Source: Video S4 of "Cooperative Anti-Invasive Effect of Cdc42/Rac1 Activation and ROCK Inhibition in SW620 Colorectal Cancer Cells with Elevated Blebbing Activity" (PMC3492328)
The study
The authors compare human colorectal cancer cell lines for invasion through Matrigel and for the activity of the small GTPases Cdc42, Rac1 and RhoA and of the kinase ROCK. They then test what PDGF, used with the aim of raising Cdc42 and Rac1 activity, and Y27632, a chemical inhibitor of ROCK, do to the cells.

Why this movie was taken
It is the treated condition for SW480, a line derived from a colorectal adenocarcinoma; a separate movie shows untreated SW480 cells. The cells were filmed after 24 h with both PDGF (PDGF-BB, 40 ng/ml) and Y27632 (10 µM). Single panel, greyscale differential interference contrast (DIC), 37°C; no fluorescent marker. The caption gives one picture every 3 s for 20 min, but the file has 101 frames, fewer than that implies, so the real time per frame is unsure. No clock or scale bar is visible in the first and last frames.

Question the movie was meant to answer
What are the shape, cell-cell contacts and surface activity of SW480 cells after the combined treatment, and do they change during filming?

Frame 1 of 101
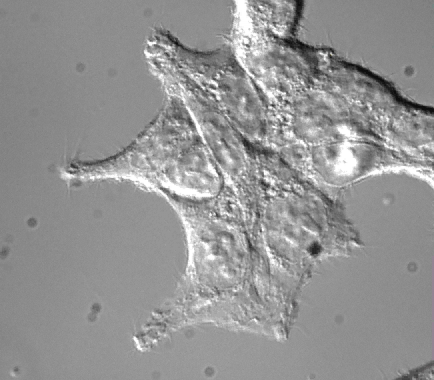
These SW480 carcinoma cells set their shape by balancing actin-driven protrusion against actomyosin pull. In cells generally, Rac1 drives branched actin into lamellipodia and ruffles and Cdc42 promotes filopodia, while RhoA, through ROCK, keeps myosin II active, which tightens the cortex, powers blebbing and retracts tails. PDGF was meant to push the first arm and Y27632 blocks ROCK, so the movie probes surface activity and contacts once the balance has been tipped for 24 h; the drugs' early effects are already past.

The cells are now well spread but still gathered as an island: several nuclei with nucleoli lie close together, and neighbours meet along long, closely apposed borders. Some overlap, as where one cell's smooth, rounded end appears to ride over its neighbours, and a thicker, domed cell body sits at the opposite side. DIC cannot show whether cadherin junctions seal these borders. Outer cells extend tapering arms with rough, probably ruffled tips, and fine hairs fringe the margin, either filopodia or retraction fibres. The margin bows inward between the arms, so some tension probably persists despite the inhibitor. The untreated SW480 island filmed for the same study is more compact, with nearly straight sides and no such arms, so the drawn-out shape may reflect treatment. I see no clear rounded blebs, but the untreated SW480 cells show none either, so their absence says little about ROCK.

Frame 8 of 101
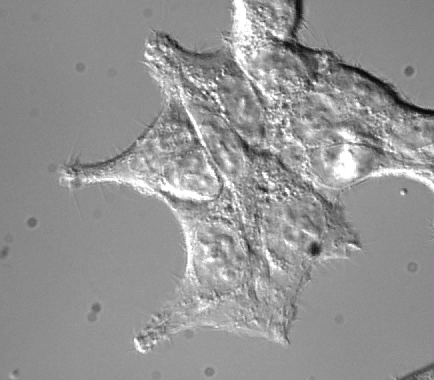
The cells keep their island and neighbour borders while actin remodels mainly at the tips of their arms. The slender arm shows it most plainly: the fine hair hanging from its tip splits, and one branch grows to about twice its starting length, while a second straight hair on the shaft becomes clearer and tilts. These are probably filopodia growing by actin assembly at their ends, since retraction fibres would lengthen only if the tip behind them withdrew, and the tip stays where it was. The lower outer corner sharpens from a blunt knob to a point without gaining ground relative to the cell bodies, so it is folding and regathering membrane in place; some of the finer change could be a small focus shift.

The bowed edges between tips hold steady, so adhesion and remaining tension seem balanced. The overlapping rounded end stays put, with no sign of crawling over its neighbours. Cytoplasmic granules rearrange, probably by motor-driven transport, so the cells are active inside. I still see no blebs expanding or retracting, but this interval is only about 20 to 85 s, depending on the true frame rate.

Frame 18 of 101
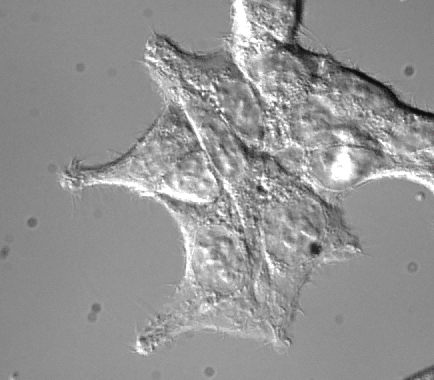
The cells now spread a thin sheet at one tip while the island holds its footprint. At the lower outer corner, which had sharpened to a point, a pale, rounded lobe creeps out beyond the point around the middle of the interval and stands about a tenth of a nucleus length beyond it by the end, with a small folded knob on its outer side. Its thinness and smooth front suggest a lamellipodium pushed by branched actin, so the sharpened corner was a step towards a small local advance. The slender arm's blunt tip folds and thickens without lengthening, and its hairs shift in angle.

Inside the island, the seam between the lower cells becomes more continuous, while the overlapping rounded end loses some of its crisp outline. It may have flattened or withdrawn slightly, but a small focus change could contribute, so this is not evidence that contacts strengthened or broke. The thick, domed cell stays in place. With bowed margins steady and no distinct blebs, surface activity remains concentrated at the tips. Untreated SW480 cells also ruffle at their corners without blebbing, so this activity alone is not a sign of ROCK inhibition.

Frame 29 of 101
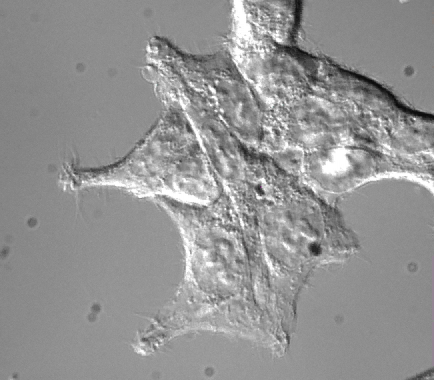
The cells now make a different kind of protrusion. Beside the tip of the upper outer arm, where the margin was frayed, a thin, clear fold spreads and by the end includes a smooth, rounded bulge with a scalloped edge below it. This could be a small bleb, where membrane lifts from the cortex under pressure, or a curled lamellipodial ruffle; its growth and retraction should tell them apart. If it is a bleb, it is the first distinct one here, and ROCK inhibition has not abolished blebbing.

The thick, domed cell also changes: its bright interior goes from an upright band to a broader, slanted patch, and its border with the neighbour on its inner side becomes clearer. The cell is probably changing thickness or moving its contents; mitotic rounding is possible, but I cannot resolve chromosomes. The overlapping rounded end holds its position, making the withdrawal I suggested unlikely. The slender arm's hairs re-angle without the arm advancing, and the island stays joined.

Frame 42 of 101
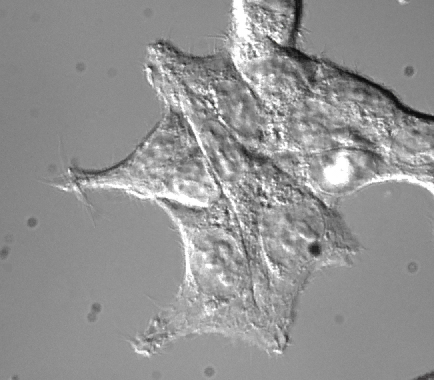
The cells have taken back the fold beside the upper outer arm's tip. Its smooth bulge shrinks step by step and is gone by the end, leaving a thicker, brighter rim. A bleb recaptured by a rebuilt, contracting cortex or a ruffle folding back could both look like this, so retraction alone does not settle which it was. If it was a bleb, some contractility probably survives ROCK inhibition, perhaps through other myosin kinases.

The slender arm now does more than re-angle its hairs. Its blunt, frilled end gives way to long, straight spikes, some projecting outward beyond the old tip, while the arm's shaft keeps its length. These are probably filopodia built from bundled actin, which fits Cdc42-type activity without proving that PDGF caused it.

The domed cell's bright interior becomes more compact, but its inner border fades again, so the earlier clearer border was temporary, perhaps a focus or thickness effect. Neighbours stay joined.

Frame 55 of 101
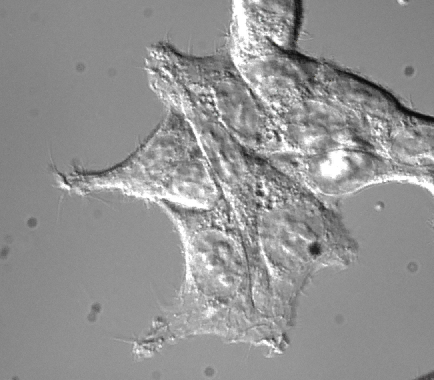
The slender arm now gains a little ground, where earlier its hairs only re-angled. Its tip thickens into a frilled knob by about the middle of the interval, roughly a tenth of a nucleus length beyond the old end, then holds there, while many of the longest spikes give way to shorter hairs. Membrane probably filled in around the bases of the filopodia as branched actin assembled between them, a common way for a tip to step forward, though the spikes may have found a foothold or simply been reabsorbed.

At the lower outer corner, the pointed tip broadens again, and late in the interval curved folds appear on the thin sheet behind it. These look like ruffles, compatible with Rac1-type activity. Beside the upper outer arm's tip, the thick rim left by the earlier bulge unrolls about midway into a small, thin lobe, which crumples into a frill by the end. Membrane that unfolds and refolds like this fits a ruffle better than a bleb.

Nuclear outlines and clustered vesicles look sharper, and so does the domed cell's border, so focus has probably shifted; its earlier border changes may also have been optical. It shows no clear mitotic rounding, and the island stays joined.

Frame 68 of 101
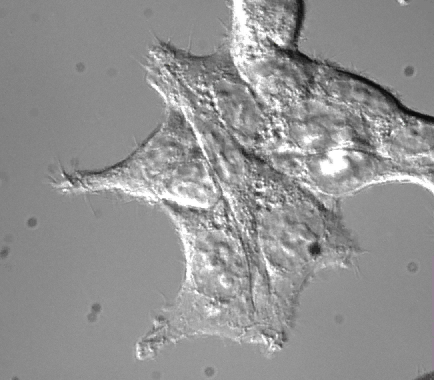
The cells now put out new spikes at the corner below the domed cell. One straight spike grows outward from its point and two or three longer ones fan from its lower end, while the edge of the thin sheet between them stays where it was. These are probably filopodia, built from bundled actin, exploring ahead of an edge that has not yet followed, though a focus shift toward the substrate may have helped reveal the finest ones. The corner was not quiet before: the thick, sharp fold it carried at the start had already flattened.

Elsewhere, protrusions turn over. The rough lower arm's long outward spike swings, shortens and is gone soon after the middle, leaving a blunter end that has not advanced, so that spike did not lead the tip forward. The slender arm's compact knob loosens into splayed hairs, but its forward step is kept. Beside the upper outer arm's tip a thin, bright-rimmed fold returns near the earlier bulge; recurrence there favours a ruffling site, but a bleb is not excluded.

Vesicle clusters rearrange within the cells, probably by motor transport, although their switch in contrast is optical. Neighbours remain joined, with no clear rounded blebs.

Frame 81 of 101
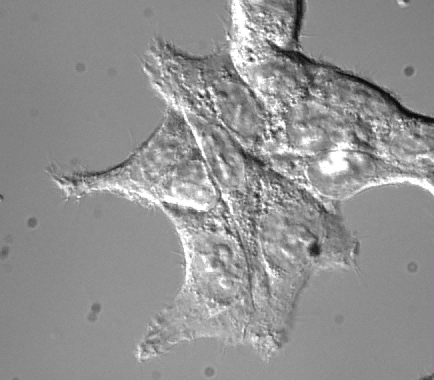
The cells convert the spiky corner below the domed cell into folded membrane. The frayed margin there smooths into a thin sheet, and from before the middle of the interval its outer edge turns up as a small, dark-rimmed fold that is still there at the end, with a few spikes remaining beside it. The edge gains no ground. Branched actin probably keeps pushing at an edge that has not gripped the substrate firmly, so it lifts into a ruffle, as happens in many cells.

Beside the upper outer arm's tip, the recurrent fold is absorbed into a frilly margin without first swelling, which favours a ruffle over a bleb. The slender arm's tip stays near its old limit while its long hairs are replaced. Both lower tips reshape, one flattening from lumps to a taper.

Sharper nuclear outlines and fading large vesicles probably partly reflect focus. The domed cell neither rounds up nor divides, and the island stays joined.

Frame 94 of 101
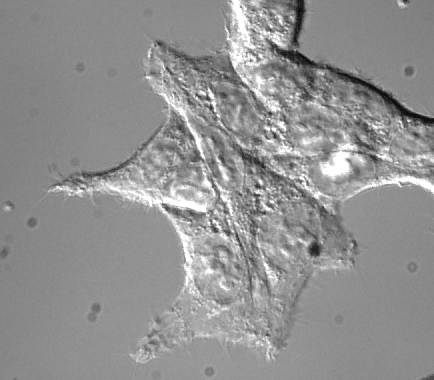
The cells now slim down or smooth several protrusions while keeping their anchorage. The slender arm's splayed, frilled end narrows by about the middle of the interval into a taper, finishing with a fine fibre pointing outward and little net gain. Its broad tip probably lost branched-actin support, leaving bundled actin or a filament of attached membrane. Because the old limit is roughly held, this is reshaping rather than withdrawal of the whole arm.

At the upper outer arm, the frilly membrane opens into a thin, clear sheet with a smoother edge, spreading across the tip without any swelling, so the same site that ruffled now lies flat again. The fold below the domed cell gathers into a compact, thicker knob and its long spikes mostly shorten or disappear, while the sheet's edge stays out, so the ruffle folded up without pulling the margin back. The rough lower arm edges slightly outward.

Hairs along the lower margin look more distinct and the domed cell's outline fainter, probably partly through focus. Neighbour borders persist, with no clear bleb cycle.

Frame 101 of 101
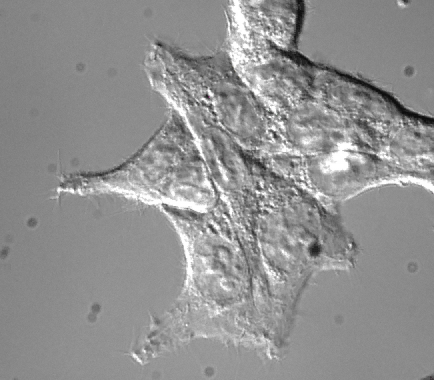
The slender arm's tip now pulls back, giving up the taper it had just formed. The withdrawal runs through the whole interval, leaving a blunt, angular end about a tenth of a nucleus length behind, near where the tip stood when filming began. The fine fibre at its end does not stay pointing outward: it swings round until it stands almost across the arm, while another long, straight spike rises on the opposite side. The cell has probably drawn in a poorly anchored tip as its actin disassembled or flowed rearward. A fibre that swings freely is not stuck down along its length, so it is more likely a filopodium than a fixed retraction fibre; the one opposite could be either.

The rough lower arm ends more sharply defined, with fine spikes, but hardly advances. The compact ruffle below the domed cell persists. Vesicles change contrast, and I read this mainly as focus.

Over the whole movie, the cells stay spread and joined while their tips cycle through spikes, ruffles and small withdrawals, without sustained migration or clear blebbing. The untreated SW480 island also ruffles without blebs but is compact and lacks these drawn-out arms, so shape differs more clearly than the kind of surface activity; with one field of each, treatment is the probable cause, not a proven one.

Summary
These SW480 cells hold their shape by balancing actin-driven protrusion, adhesion and remaining tension. Filming covers about 5 min at 3 s per frame, or 20 min if the frames span the stated duration; paired times use these limits. Throughout, the cells form a spread, joined island with inward-curving margins between anchored arms. Remodelling of the edge concentrates at the tips, while vesicle clusters inside move more than any edge. The lower outer corner spreads a thin lobe by frame 18 (0.9 or 3.4 min). A fold with a smooth bulge forms beside the upper outer arm by frame 29 (1.4 or 5.6 min) and folds down to a thick rim by frame 42 (2 or 8 min); that site keeps unfolding and ruffling afterwards. The slender arm puts out spikes by frame 42, steps forward by about a tenth of a nucleus length by frame 55 (2.7 or 11 min), and returns almost to its starting point by frame 101. Below the domed cell, a fold present at the start flattens by frame 29, spikes appear by frame 68, and a new ruffle stands from about frame 73 (3.6 or 14 min) to the end.

The whole field drifts by about a fifth of a nucleus length. A particle outside the cells moves with them, so this is stage drift and not migration, and tip changes are judged relative to cell bodies.

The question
The movie answers this largely. After treatment, the cells are spread and angular, with tapering arms and long, closely apposed borders that persist in frames 1, 18, 55, 81 and 101. Surface activity is mostly turnover of fine spikes and ruffles at tips and free margins, best seen on the slender arm across frames 1, 42, 55, 81 and 101. Overall shape and contacts change little during filming: the island fills about 70% of its convex outline at the start, middle and end. I see no clear bleb cycle; the bulge at frame 29 is most likely a ruffle.

The untreated SW480 movie shows a compact group filling about 90% of its convex outline, with nearly straight sides, crisp borders, no long arms, and vigorous ruffling and short spikes around most of the margin. It shows no clear blebs either, so treatment did not remove blebbing from SW480 as far as these films show. Blebs would have been recognisable: SW620 cells in the same study bleb conspicuously before treatment and largely stop later in that film. The contrast suggests that treatment goes with drawn-out shape and activity gathered at tips, but it rests on one field each, at apparently different magnification and group size. It cannot separate PDGF from Y27632, and DIC does not show junction proteins or GTPase activity. Other work reports high PDGF receptor β expression in SW480 (PMC3759664), so a PDGF response is plausible.

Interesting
1. The slender arm keeps its shaft while its tip alternates between spikes, frills and a blunt knob, and ends where it began. A stable adhesion may anchor it while filopodia and branched actin exchange; I am moderately confident. In PDGF-treated fibroblasts on square islands, Rac activity and lamellipodia favour adhesion-rich corners, and this needs paxillin (PMC3237434). Imaging LifeAct with paxillin, then inhibiting Arp2/3 or formins, would test this here.

2. The margins stay bowed inward despite ROCK inhibitor, and more so than in the untreated group. Residual myosin activity, for instance through MLCK or MRCK, could maintain tension, but passive elasticity, incomplete inhibition or arms left behind by weak retraction could too. The curvature is clear; the cause is a guess. Phospho-myosin staining, traction force microscopy and blebbistatin added to treated cells would separate these.

3. One cell's smooth, rounded end appears to overlap its neighbours and holds its place beside them throughout. This could be weak contact inhibition, or a thick cell pressed against a border. I am fairly sure of the persistent outline, less so of overlap. Confocal stacks with membrane dye and E-cadherin labelling, with and without each drug, would test it.

